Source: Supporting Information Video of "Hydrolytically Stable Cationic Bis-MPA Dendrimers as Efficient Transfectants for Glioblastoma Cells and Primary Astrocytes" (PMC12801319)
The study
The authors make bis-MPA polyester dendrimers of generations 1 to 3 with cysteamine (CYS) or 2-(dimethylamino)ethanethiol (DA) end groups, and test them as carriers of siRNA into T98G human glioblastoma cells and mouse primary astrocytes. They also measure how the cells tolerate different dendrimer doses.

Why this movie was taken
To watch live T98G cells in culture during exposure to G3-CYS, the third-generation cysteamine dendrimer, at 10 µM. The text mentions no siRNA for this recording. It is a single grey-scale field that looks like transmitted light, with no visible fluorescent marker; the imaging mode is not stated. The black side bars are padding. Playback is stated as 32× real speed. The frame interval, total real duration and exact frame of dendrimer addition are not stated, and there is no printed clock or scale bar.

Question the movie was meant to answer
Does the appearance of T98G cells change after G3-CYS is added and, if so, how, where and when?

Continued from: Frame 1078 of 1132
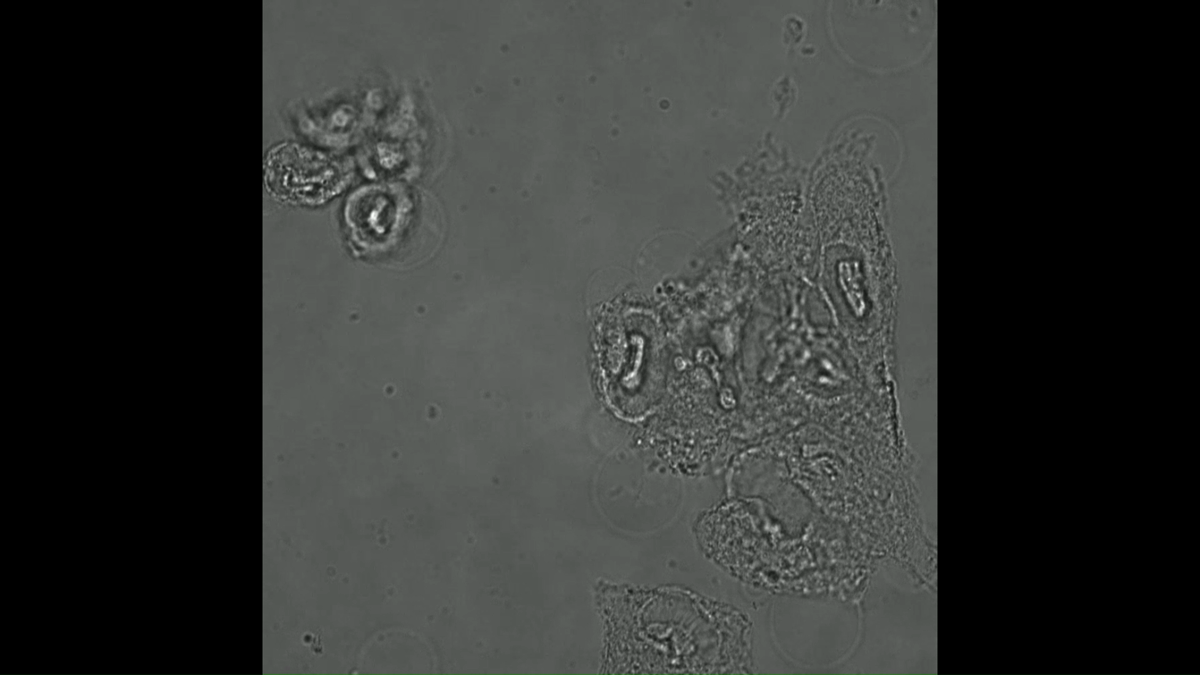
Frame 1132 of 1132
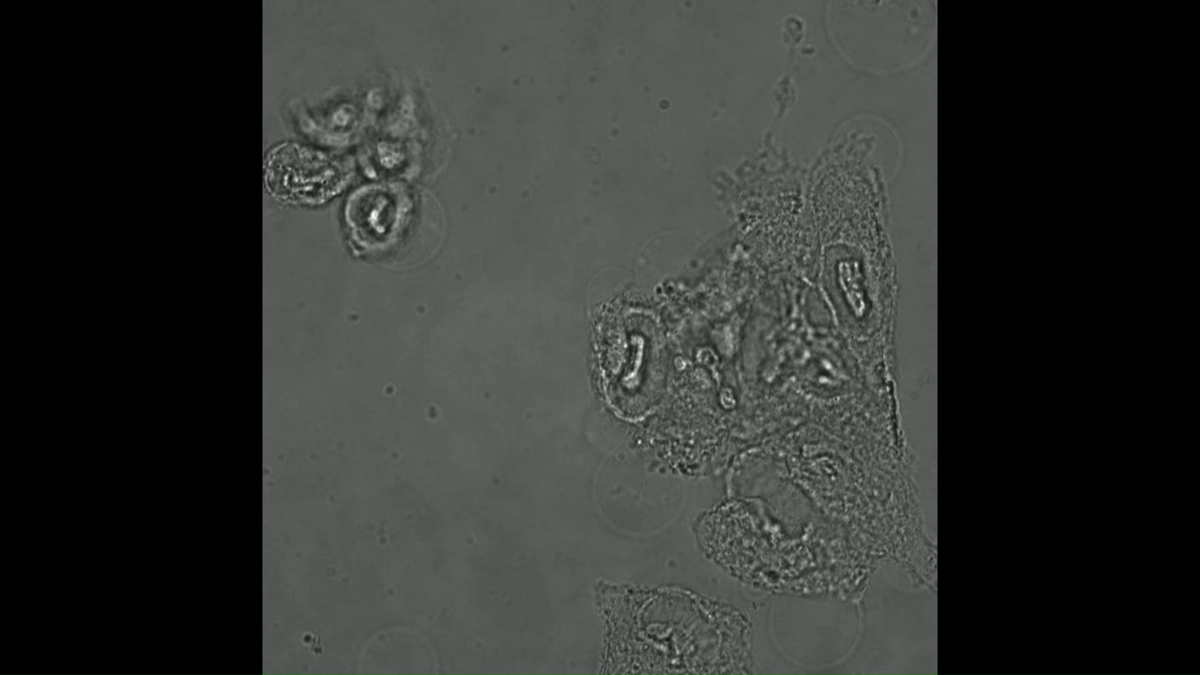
The T98G cells end the recording in the same arrested state, with neither repair nor collapse over about another minute at an ordinary video rate. The condensed nuclei of the compact and elongated cells, the large cell's clumped chromatin and the linked rounded bodies hold their form. Granules show no net transport, and the anchored bodies do not respread. The bleb below the compact cell does not widen measurably, and no bleb bursts or retracts, which fits membrane whose osmotic drive has largely run down.

Across the movie, the cells' appearance clearly changes: a cell-by-cell change in relief and margins, then persistent blebs at many cell edges, then staggered nuclear condensation, then stillness. That order suggests surface injury first, with ion entry and energy failure probably following, as expected if G3-CYS permeabilises the plasma membrane. The addition is not marked. If the jolt and darkening at frames 25–29 were the moment of addition, the first cells responded within roughly ten seconds and the slowest within about 40 seconds. Without a control or viability dye, neither G3-CYS as the cause nor cell death is proven.

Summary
T98G cells stay flat through adhesions and a membrane tethered to actin cortex, while ion pumps hold their volume. G3-CYS, a polycation, probably binds the anionic surface and can permeabilise it. Times assume about 30 frames per second of playback (roughly 20 minutes in all). Cells are attached and steady until a single jolt and lasting darkening of the field at frames 25–29 (about 0.5 min), probably liquid being added. Cells then change one after another: the upper cluster cell from about frame 29, the compact cell from about 33, most spread cells by about 51, and the thin cell below the compact one by about 63–76. The compact cell's margin advances by about a quarter of its width by frame 76. By frame 154 (about 2.7 min), clear blebs rise from the compact cell and the upper cluster cell; by frame 289 (about 5 min), they stand at many edges, enlarging without retracting. Nuclear contents collapse cell by cell between about frames 345 and 590 (6–10.5 min), the large cell last. Cell bodies then stay nearly frozen, while some blebs widen and one deflates, until little changes after about frame 949 (17 min). Ion entry, water influx and ATP loss would explain this sequence, but none was measured.

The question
Largely answered for appearance. T98G appearance clearly changes: relief and margins from about frames 29–76, early blebs by 154, widespread blebs by 289, collapsed nuclear contents by 421–590, and a nearly static state through 1132. Changes occur at cell edges, in cytoplasm and in nuclei, in the cluster, the spread group and the separate spread cell alike, while most bodies stay anchored. The addition frame is not stated. If the jolt at frames 25–29 marks it, the first cells respond within roughly ten seconds, the slowest within about 40 seconds, and blebs are plain about two minutes later. Earlier amino-functional bis-MPA dendrimers, including G3, released no toxic levels of LDH from U87 glioblastoma cells up to 10 µM, although G3 and G4 harmed neurons [PMC6222295], so the end group or cell type may matter. Without an untreated control or viability dye, the movie does not prove that G3-CYS caused the change or that cells died.

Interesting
1. Blebs start clear and are never seen to rebuild a cortex and retract, unlike ordinary blebs, which in other cells retract over 1–2 minutes [PMC4632591]. Two touching blebs appear to fuse within seconds (frames 487–491), and one gains fine specks within its outline after about frame 549. This could mean cortex-free, osmotically inflated membrane. I am confident of the form, moderately of the mechanism. Image a membrane dye, LifeAct and propidium iodide together, and add osmotic protectants of graded size to estimate lesion size.

2. Nuclear contents shrink inside a larger outline at different times: lower and elongated cells from about frames 345–421, the lowest cluster cell about 405–445, the compact cell about 421–469, the large cell about 530–590. Chromatin may detach from an envelope that keeps its size, perhaps through calcium entry. I am fairly sure of the condensation, less of the outline's identity. Image labelled histone H2B and lamin with a calcium reporter, with and without extracellular calcium.

3. The bleb at the spread group's lower-left flank loses about half its radius between about frames 709 and 949, while others widen slightly. Individual blebs may differ in leakiness. Confidence is moderate to good, since its rim stays in focus as it shrinks. Follow dextrans of several sizes into each bleb by confocal imaging.

